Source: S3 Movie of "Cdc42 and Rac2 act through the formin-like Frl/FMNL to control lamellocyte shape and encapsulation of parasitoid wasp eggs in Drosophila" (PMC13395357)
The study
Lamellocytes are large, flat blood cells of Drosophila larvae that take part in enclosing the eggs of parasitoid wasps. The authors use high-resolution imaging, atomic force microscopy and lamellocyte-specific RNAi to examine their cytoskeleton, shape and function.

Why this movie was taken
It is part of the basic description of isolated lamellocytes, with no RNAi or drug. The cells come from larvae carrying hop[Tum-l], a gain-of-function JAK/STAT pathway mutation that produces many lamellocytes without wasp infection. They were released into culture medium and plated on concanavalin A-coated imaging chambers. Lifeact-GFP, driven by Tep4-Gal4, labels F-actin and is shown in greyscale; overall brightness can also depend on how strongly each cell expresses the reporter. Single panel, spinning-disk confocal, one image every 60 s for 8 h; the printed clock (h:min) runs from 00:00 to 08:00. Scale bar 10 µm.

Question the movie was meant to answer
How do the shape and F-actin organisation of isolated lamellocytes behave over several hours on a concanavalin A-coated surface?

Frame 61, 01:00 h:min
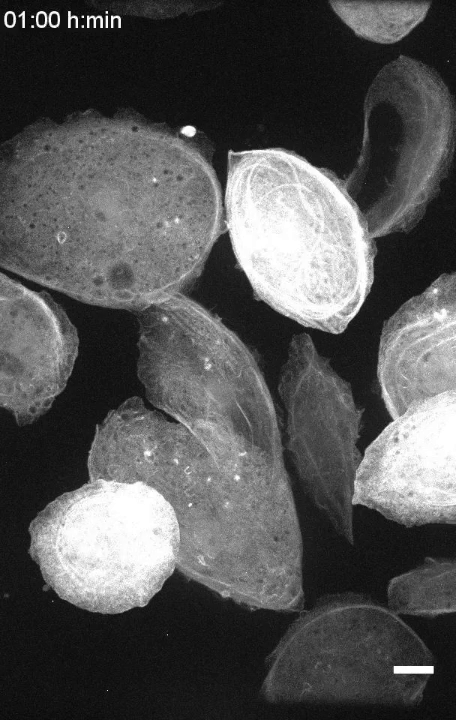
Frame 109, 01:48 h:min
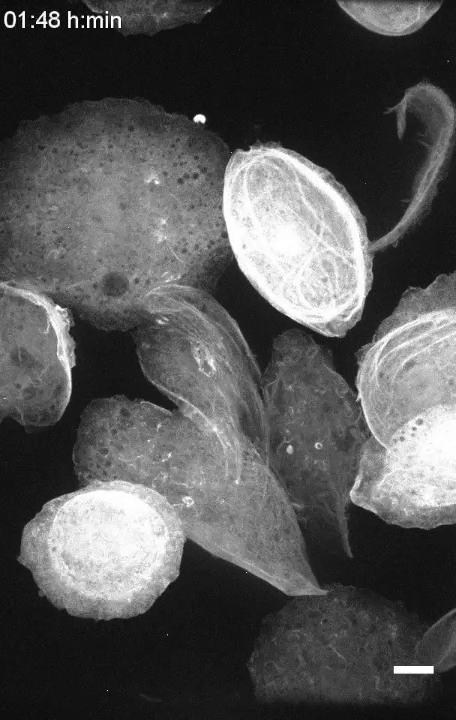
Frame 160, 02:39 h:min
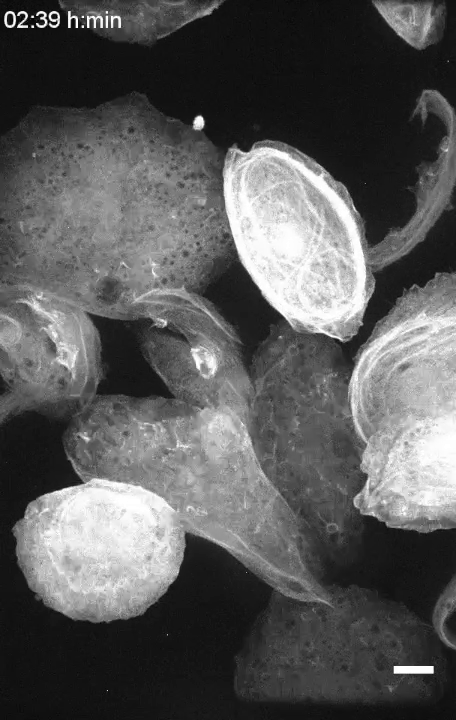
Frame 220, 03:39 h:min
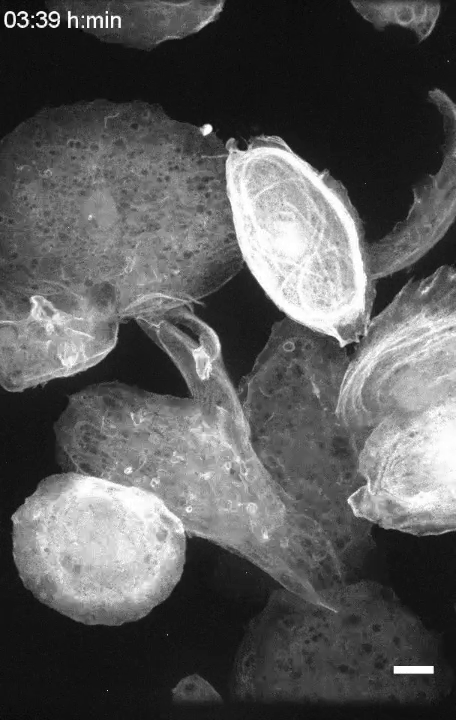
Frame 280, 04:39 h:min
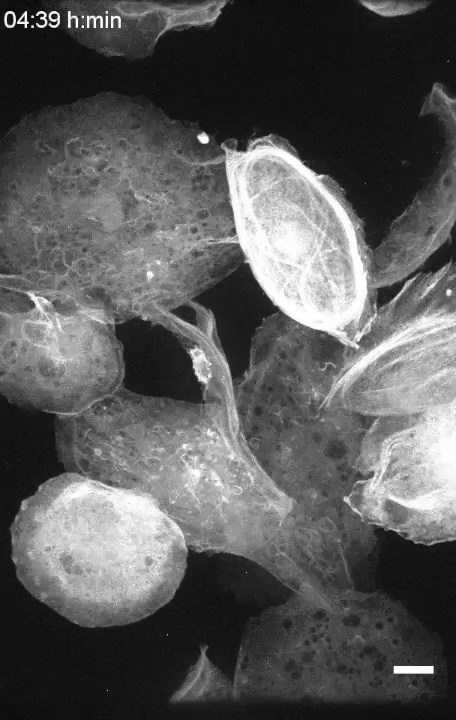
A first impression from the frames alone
A bright actin ring stays fixed to one place for about 7 h while its cell reshapes around it. Seen: a small bright F-actin spot sits at this site by about 00:27-00:41, earlier than my notes said. It opens into a ring several µm long by about 01:36 and is still there, crumpled, at 08:00. By eye on the contact sheets its position changes by only about 1-1.5 µm. Meanwhile the cell narrows, a slit opens beside the ring, the ring ends up at a free edge, and a new sheet later grows past it. Known: dorsal ruffles and macropinocytic cups usually last minutes and move with the cell surface. Inference: a structure that keeps its place while its cell moves is probably attached to the coated surface or to something stuck there. A podosome-like or adhesion-linked ring, or actin around a trapped particle, fits better than the free fold favoured in my notes. It may also pin the strap and set where the slit opens.

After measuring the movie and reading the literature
Actin ring holds its place as cell reshapes
In one fly immune cell, of about ten in view, a crumpled actin ring stayed within a few micrometres of one spot for at least six hours while the cell narrowed and shifted around it; the paper marks this ring with arrows but, in the text read, does not discuss that it stays put.

Untested first: whether the ring touches the glass, carries adhesion proteins, holds a particle or causes the slit cannot be settled from this movie, and no calls remain for further tests.

When lamellocytes spread on concanavalin A they fold, ruffle and overlap. In one cell of about ten in view, a bright fold junction appears at one place by about 14-22 min, opens into a ring by about 90 min and is still there, crumpled, at 8 h. The observation is correct. Over frames 110-481 (6.2 h) the centroid scatters by 0.5-0.9 µm SD, with excursions of 2-4 µm and a net shift of about 0.6 µm. Earlier continuity is by eye only.

The cell around it moves. On the ring's row the left margin retreats from 17 µm away until only the ring's own outline remains there, and later a new sheet grows past; a strap fibre moves about 4 µm away. I no longer count the margin's two-hour halt as independent evidence, because the measured edge is then the ring itself. A slit is first visible at the ring's upper end near frame 134 and lengthens towards a smaller bright spot that holds still for 1.5 h, then drifts about 2 µm and is lost. The outline changes over time, though no faster than an ordinary bright region of the cell below.

This suits a structure held locally, which I put at about 0.5; a free ruffle over quiet cortex is the main rival. Podosome ring and trapped particle are possible, with nothing specific in favour of either.

Other movies weaken the claim. Long-lived rings or crumples occur in 3 of 5 opened: S4, the colchicine half of S7 and S8. A ring staying fixed while its cell reshapes occurs in 0 of 5. The S7 ring wanders over 12-14 µm, in a drug-treated cell; S8 is uninformative because its cell hardly changes; S4 was not tracked, and its side views do not settle basal contact.

The source paper already shows this object: Fig 1E arrows it from 1 to 7 h, and the text describes circular ruffles and vesicles with ring-like F-actin. The text read does not comment on its duration or position. The nearest outside paper opened, on fibroblast circular dorsal ruffles, reports lifetimes up to tens of minutes and stalling in place for minutes. What is left is modest: a single fixed, hours-long example.

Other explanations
1. Free dorsal ruffle or fold over locally quiet cortex (about 0.3). For: the paper reads it as a circular ruffle or vesicle; similar rings occur in S4, S7, S8; outline writhes. Against: edges and a nearby fibre move several µm relative to it.
2. Actin around a trapped particle or stalled uptake (about 0.15, counted within attachment). For: hollow, fluctuating wall, hours-long. Against: no particle seen, no brightfield; untestable here.
3. Podosome belt or adhesion ring (about 0.1, counted within attachment). Against: crumpled 6-8 µm outline, no resolved cores, no marker.
4. Remnant or stuck debris (about 0.15). For: sits at or just outside the strap edge about frames 385-412. Against: outline keeps changing, and it began inside the cell.
5. Drift, display or splice artefact (under 0.05). Against: no duplicates, and different structures move differently at the same time. Not fully closed, as no fiducial.

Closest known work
PMC13395357 (source, opened in part): same ring, arrowed over 7 h, called circular ruffle/vesicle; gives no position tracking or attachment.
PMC4289068 (opened, passages; nearest outside paper): circular dorsal ruffles on fibroblasts last up to several tens of minutes, and some stall near the cell edge and fluctuate about a fixed position for several minutes. What is left as new: hours rather than minutes, and position held while the cell reshapes, in one lamellocyte.
PMC5897098 (abstract only): F-actin cuff, responding to integrin activation, stabilises frustrated phagosomes around Candida hyphae; visible target, macrophage.
PMC3095607 (abstract only; the attempt to read it was refused for lack of calls): lamellocytes need the integrin Mys to adhere to capsules.
No paper on hours-long site-fixed actin rings in lamellocytes appeared in eight title/abstract searches, a weak negative.

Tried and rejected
Drift correction from the bright debris and the dim disc: debris moves with a cell, the disc tracker jumped to the strap. Backward centroid tracking before about frame 54. The persistence scan does not single out the ring: the left cell reaches 475 min and the lower lobe 293 min. Right-edge values after frame 340 are invalid because the strap touches its neighbour; the last fibre point (frame 425) may be another feature. 'Edge arrest' as independent evidence: dropped, since the threshold edge is the ring. S8 centroid is noisy by up to about 10 px. Basal versus dorsal location could not be read from S4.

